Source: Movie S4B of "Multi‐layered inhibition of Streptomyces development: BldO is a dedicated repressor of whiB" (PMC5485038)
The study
The authors examine what the gene bldO, encoding a putative transcription factor, does in the life cycle of the filamentous bacterium Streptomyces venezuelae, which grows as branching hyphae and can form chains of spores in liquid medium.

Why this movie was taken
It follows activity of the bldO promoter in living cells. Wild-type S. venezuelae carries a bldOp-ypet transcriptional fusion: YPet (yellow) is made from the bldO promoter, so its brightness reports promoter activity, not the location of the BldO protein. A strain with promoterless ypet was filmed separately as the control. Cells grew from spores at 30°C in a microfluidic plate with flowing nutrient broth. Single panel, widefield fluorescence, 100x objective, 250 ms exposure, one image per hour; the clock at bottom left gives hours:minutes since the first image, and usable frames run from 09:00 to 21:00. No scale bar is given.

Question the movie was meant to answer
When, and in which cells, is the bldO promoter active?

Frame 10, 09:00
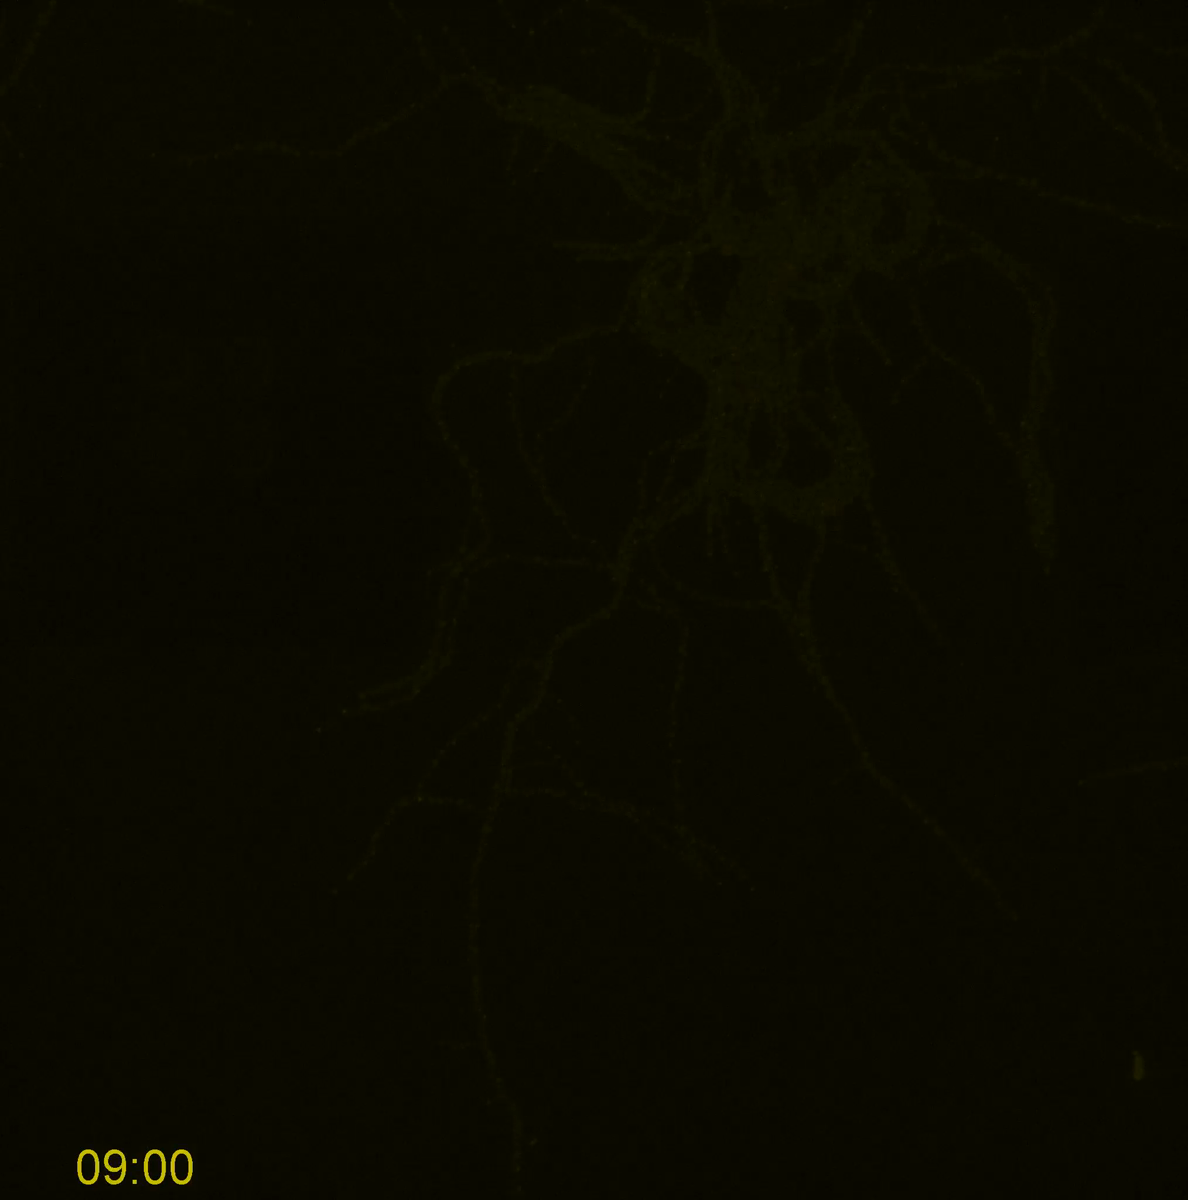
The system is a young *Streptomyces venezuelae* colony in vegetative growth, with long hyphae radiating and branching from a dense centre where two founding spores germinated. In this genus, hyphae extend by building new wall at their tips, guided by the polar protein DivIVA, and start branches by setting up new tips along the sides. Sparse cross-walls leave long compartments holding many chromosomes. Later, selected hyphae stop growing, and ladders of FtsZ rings divide them into chains of single-genome spores, a switch controlled by Bld and Whi regulators.

The experiment asks where bldO transcription fits into this cycle. YPet made from the bldO promoter should fill the cytoplasm of any compartment that uses it. Because YPet is usually stable, its level reflects synthesis accumulated over time, minus dilution by growth, so a fall in promoter activity would show late.

At 09:00 the mycelium is well established, but its signal barely exceeds background. The glow is similar in peripheral hyphae and the centre, where overlapping filaments add light, and no hypha or tip stands out. Hyphae of the promoterless strain, filmed separately, are on average somewhat dimmer still at this hour, so the promoter may be weakly active during growth, but the two ranges overlap. The brightest cell is a late spore beyond the colony's edge that is only starting to elongate; its YPet was probably packed in when its parent sporulated and has not yet been diluted. No spore chains are visible.

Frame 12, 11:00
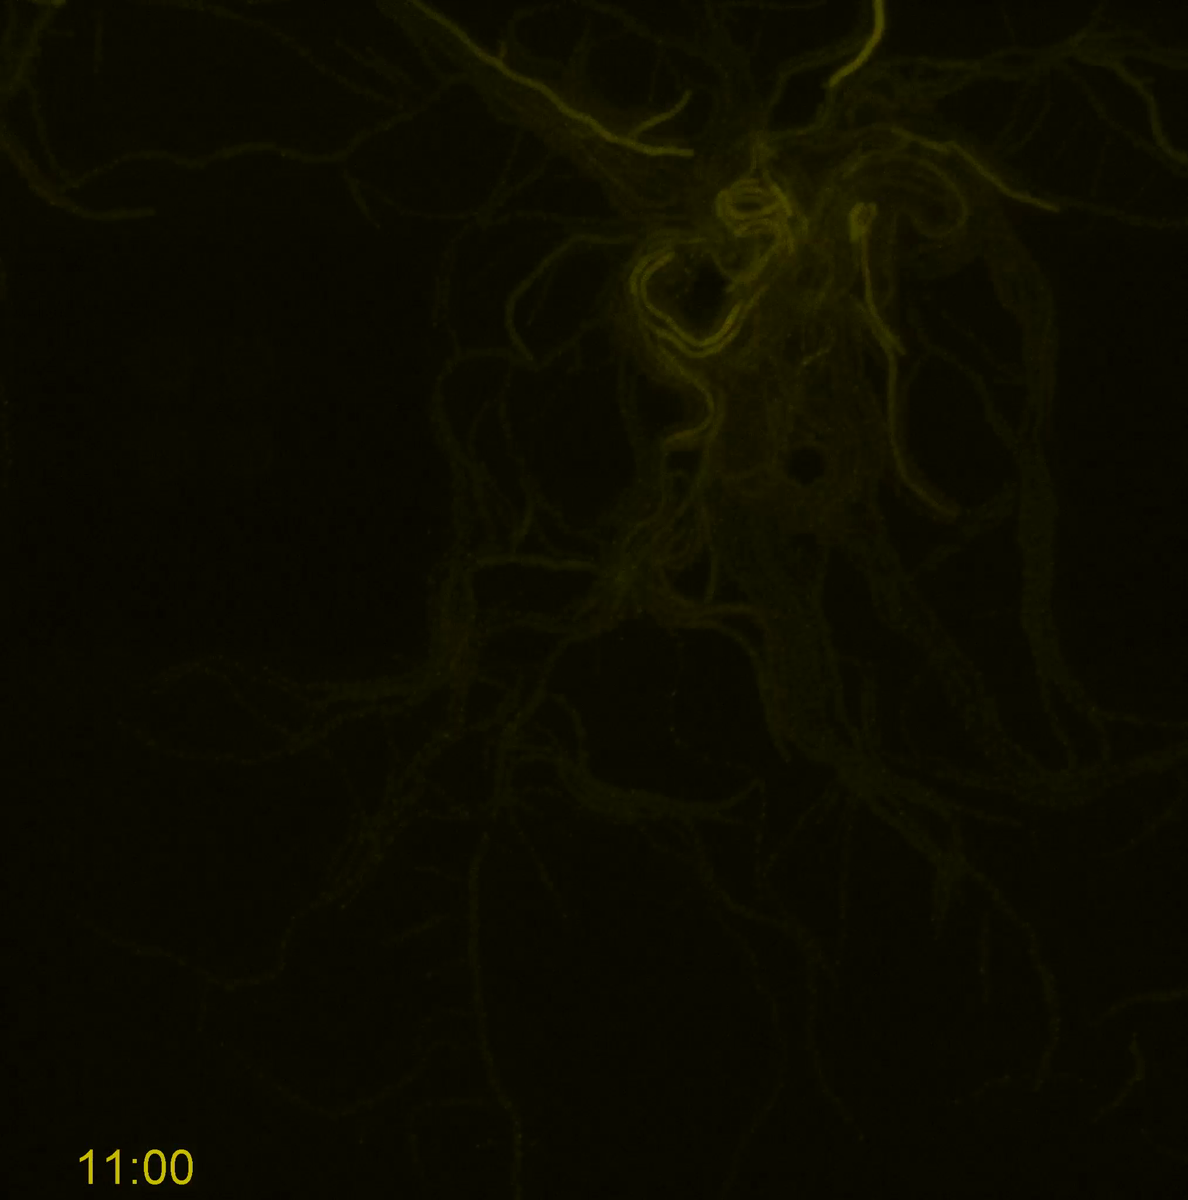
Individual hyphae are now building up YPet, so the bldO promoter has become much more active in part of the mycelium. At 10:00 one hypha near the colony's centre already stands out. By 11:00 several do, mostly coiled or curved filaments in the older interior, while others beside them and most of the periphery stay dim.

YPet fills these hyphae fairly evenly, as expected for a cytoplasmic reporter. Some bright stretches end abruptly, at a tip or perhaps at a cross-wall. Cross-walls would limit protein mixing and let neighbouring compartments keep different expression states. The bright hyphae are several times brighter than anything in the promoterless strain at the same hour, so autofluorescence cannot explain them. Slower growth could add to the rise by reducing YPet dilution.

Meanwhile peripheral hyphae keep extending and branching, so the colony is growing as some hyphae diverge. The bright ones may be entering development, but they show no spore chains or regular septa yet.

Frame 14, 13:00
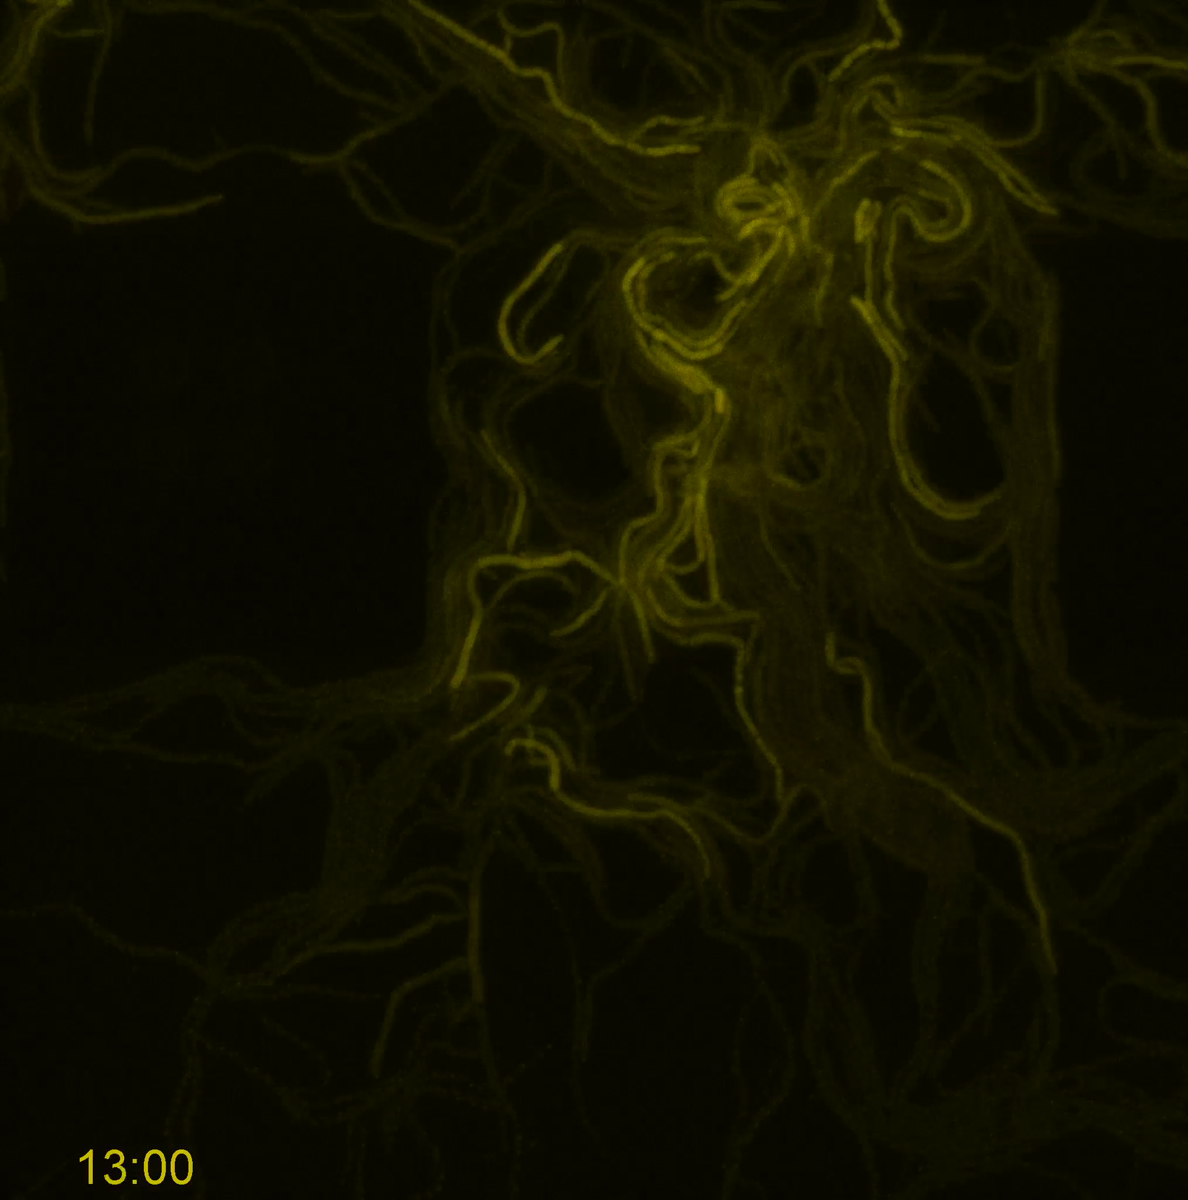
The bldO promoter is now active in many more hyphae, with recruitment spreading outward from the colony's older centre. Filaments that were faint at 11:00, including the hooked one beside the central coils and several in the surrounding branches, have built up YPet by 12:00 and more by 13:00. The early ones have mostly brightened further or stayed bright. Neighbours and most outer hyphae remain dimmer, so activation still differs between compartments, probably reflecting age or local nutrient conditions in the dense mat despite the flowing medium.

Growth arrest is not required for the rise. One brightening hypha at the colony's far side advances its tip each hour, so slower dilution alone cannot explain its signal. The hooked hypha, by contrast, extends during the first hour and then hardly moves while still gaining YPet.

The first hypha to light up, which already stood out at 10:00, is also the first to divide. It is smooth or only faintly uneven at 12:00; by 13:00 it is bent and split into a row of short compartments, and the matching transmitted-light film shows the same constrictions. About three hours therefore separate its first clear YPet from visible, sporulation-like septation. Another early bright hypha has become angular, perhaps at the start of the same change.

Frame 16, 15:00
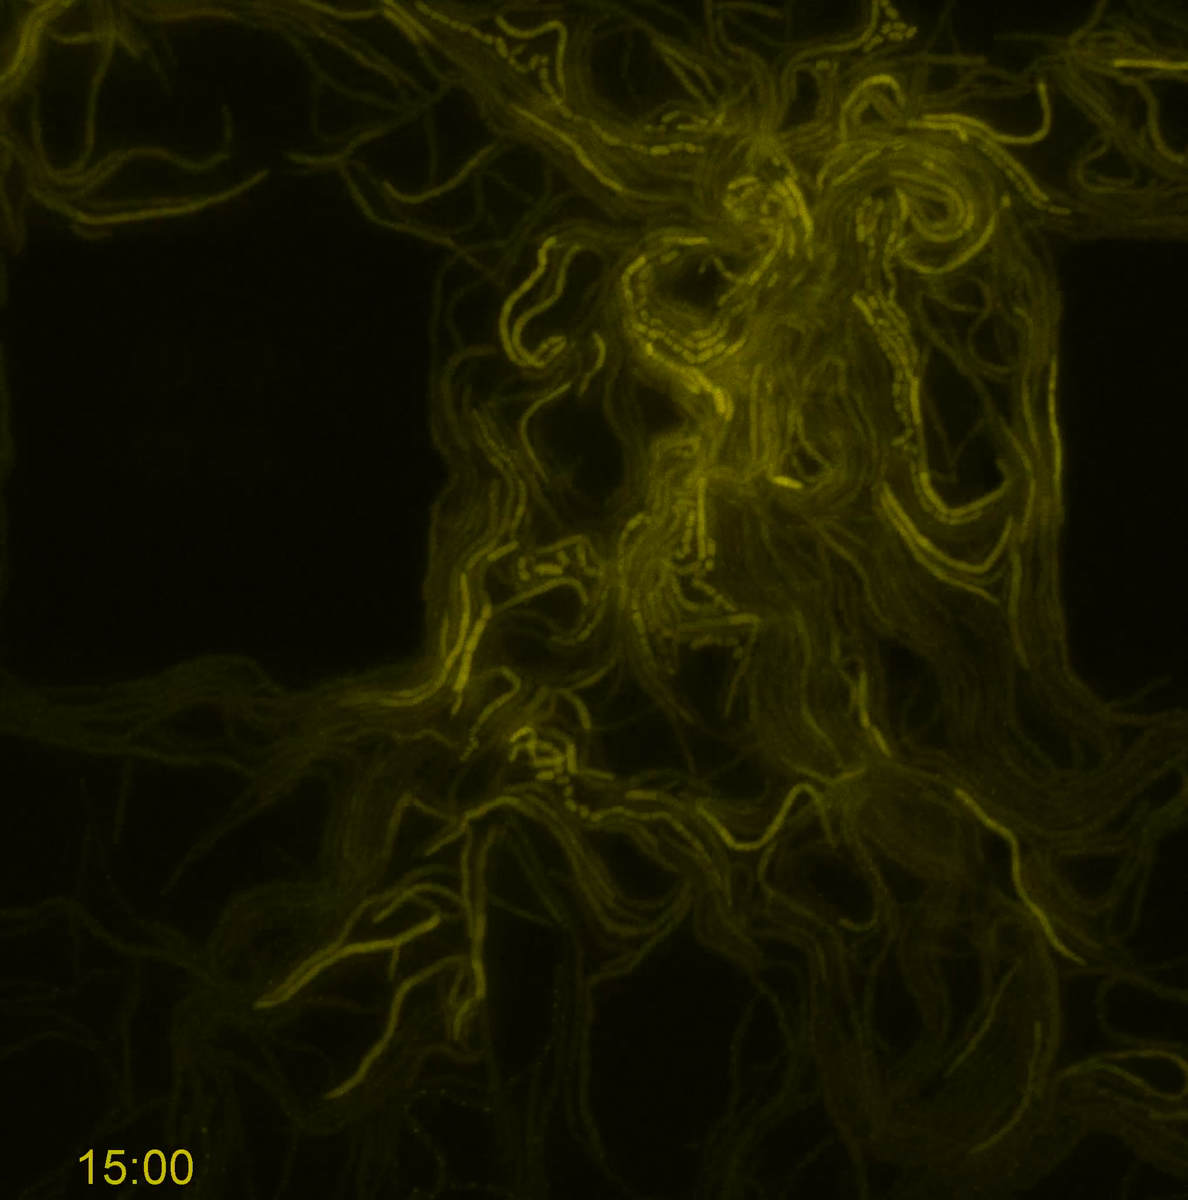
Many of the early bldO-expressing hyphae are now dividing into chains of short compartments, following the first one. YPet fills the cytoplasm, so the dark gaps that now interrupt it mark cross-walls or constrictions. By 14:00 that first chain has already come apart into loose short cells, and a few hyphae near the colony's centre are beaded; by 15:00 the central coils and the long hypha beside them are segmented too. This near-simultaneous division along long stretches fits FtsZ ladders forming sporulation septa, though compartment lengths vary and mature spores cannot be confirmed. Some chains zigzag, probably as compartments round up and loosen at their junctions.

In these hyphae YPet rose hours before division became visible. The compartments remain bright, but inherited YPet could account for that.

Meanwhile, outer hyphae brighten yet stay continuous, and several, including the peripheral fan of branches, are still extending. Promoter activity therefore spans growth and the approach to septation, with the periphery probably lagging behind the older centre.

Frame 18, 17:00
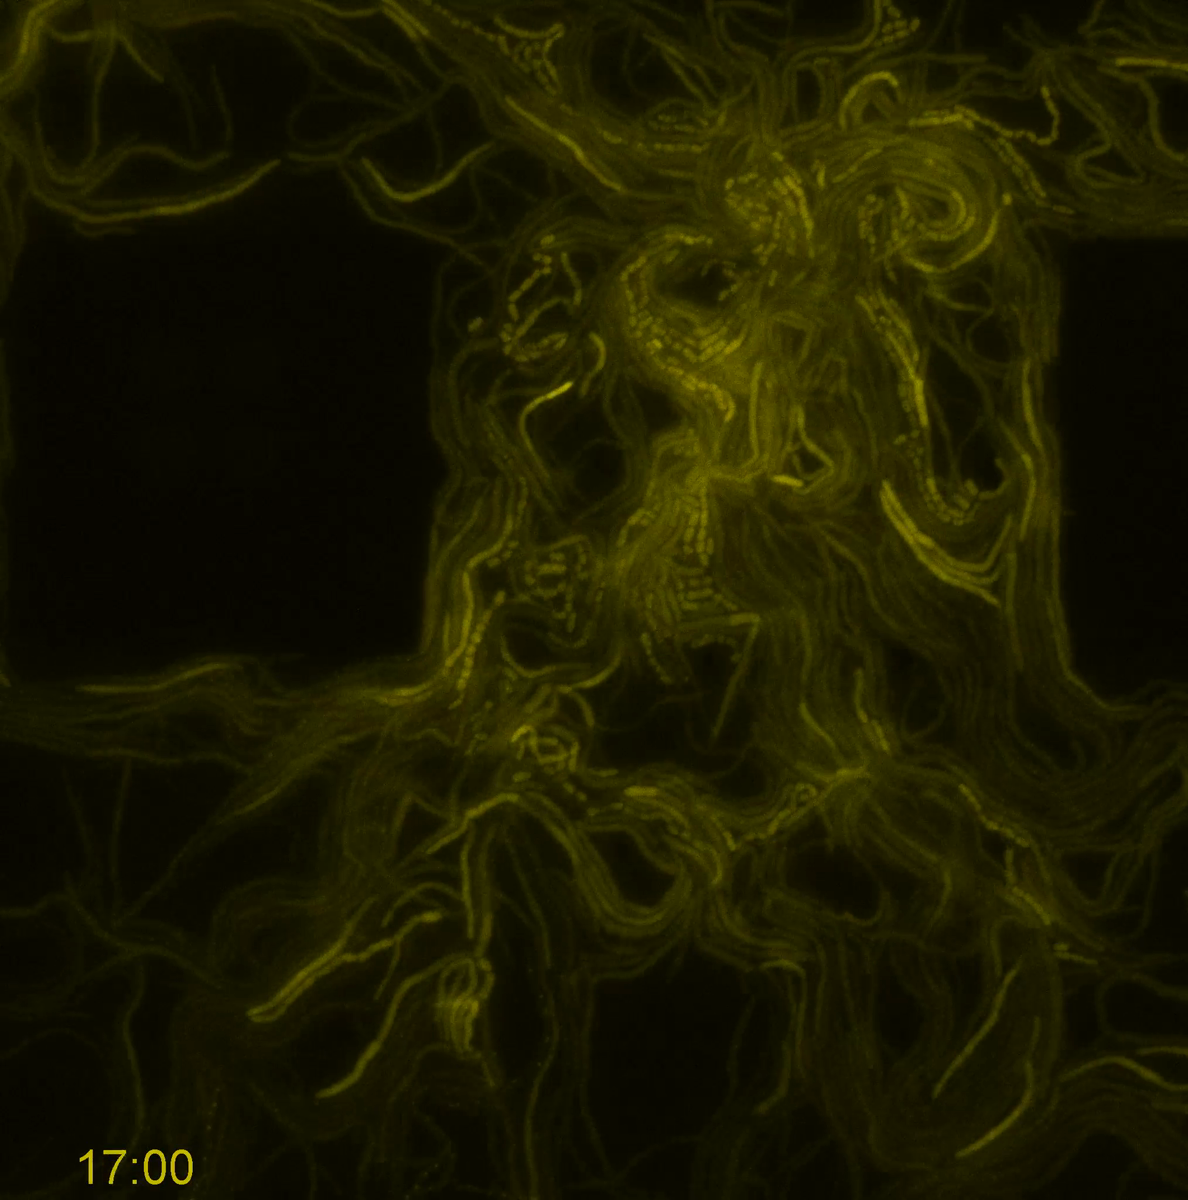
Sporulation-like division is spreading into hyphae that had already built up YPet, which strengthens the link between bldO expression and approaching septation. The looped hyphae beside the central coils, mostly continuous at 15:00, are breaking into short compartments by 16:00 and are beaded by 17:00. The bright hypha at the colony's far side becomes a zigzag chain within an hour, whereas the hooked hypha near the upper edge stays smooth until 16:00 and is beaded by 17:00. Each long stretch converts within an hour or two, but neighbouring hyphae start at different times, as expected if each compartment commits separately.

Some newly formed chains look dimmer than their parent hyphae, by about a tenth or less. The promoter may have shut down, but without growth to dilute stable YPet this would also need protein loss; smaller compartments or focus changes could contribute.

Bright expression does not fix the timing: an arc of hyphae stays bright and largely unsegmented. In the peripheral fan, the main tips have almost stopped, and by 17:00 one branch has turned wavy and pinched along its middle while its end stays smooth, so division there is beginning in one stretch. A small tuft fills in beside these branches.

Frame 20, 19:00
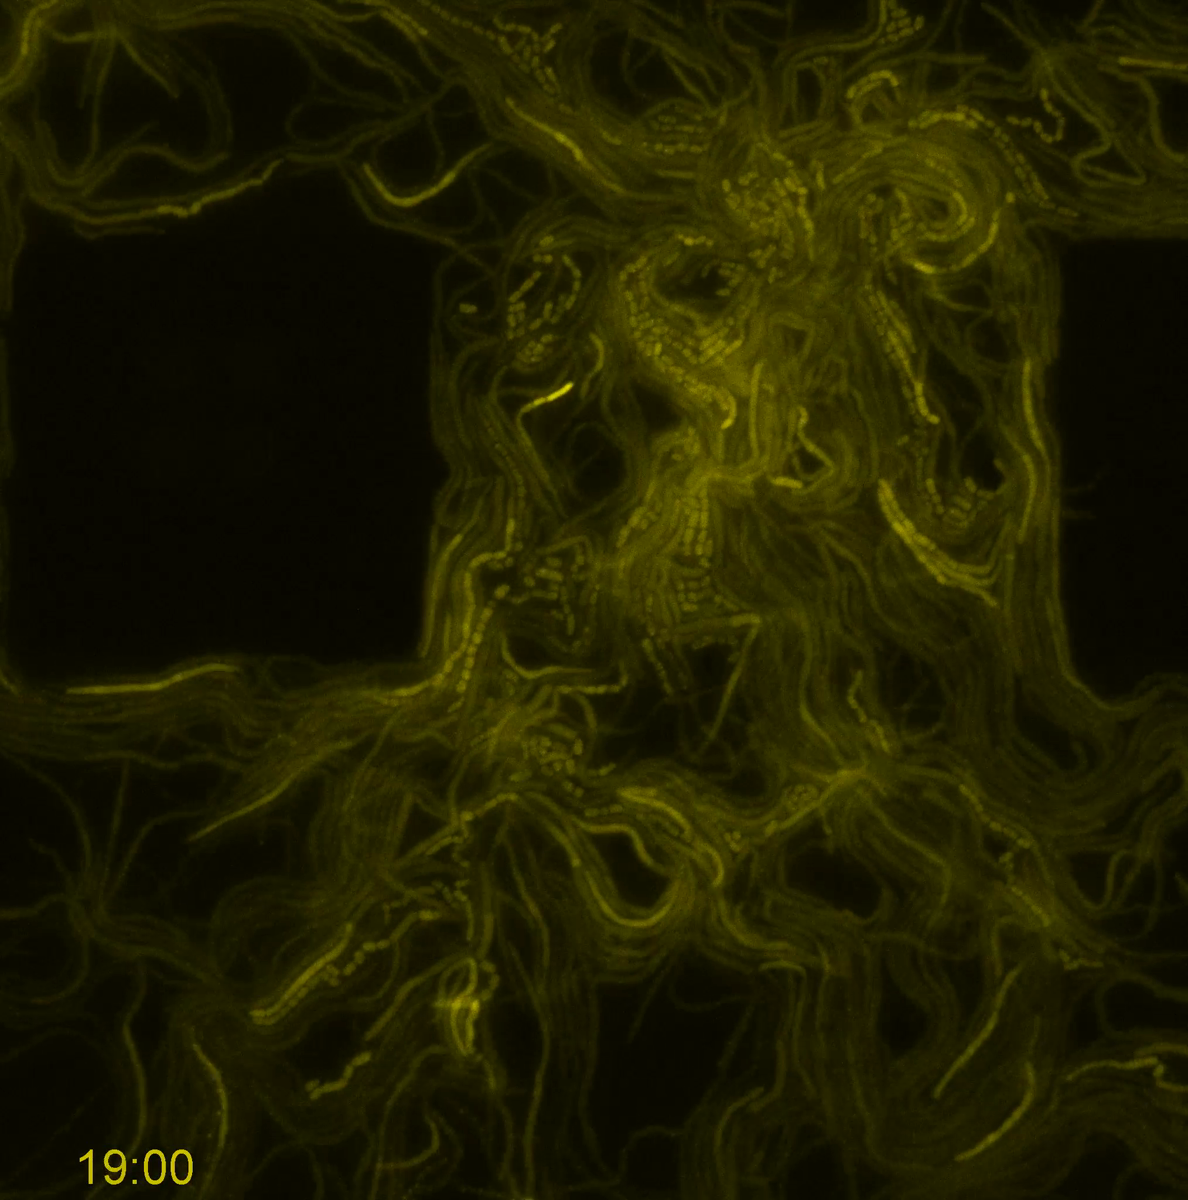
Sporulation-like division has now spread through the peripheral fan, confirming that its outer hyphae lag behind the centre but follow the same sequence. Its main hyphae built up YPet, nearly stopped extending, then divided. The branch that was pinched at 17:00 is a string of beads along its middle by 18:00. Another kinks by 18:00, and by 19:00 its end is a knobbly zigzag separated from the dimmer stretch behind it. The stem feeding the fan is smooth at 18:00 and partly a crooked chain an hour later. Far from the fan, a long outer hypha near the upper edge, extending until about 16:00 and bright and smooth at 18:00, has also become a zigzag by 19:00. Such buckling probably reflects compartments rounding and loosening as septa complete.

The bright arc that lagged at 17:00 is now segmented along part of its length, so high bldO expression there preceded division rather than marking a failure to divide. A short, intensely bright stretch near the central coils keeps gaining YPet and is set off from its dimmer neighbour by a dark gap, probably a cross-wall, but shows no regular chain, so timing remains compartment-specific.

Elsewhere, a few previously faint outer hyphae extend or gain YPet, so recruitment continues. Older chains keep their signal, which stable YPet could explain without ongoing transcription.

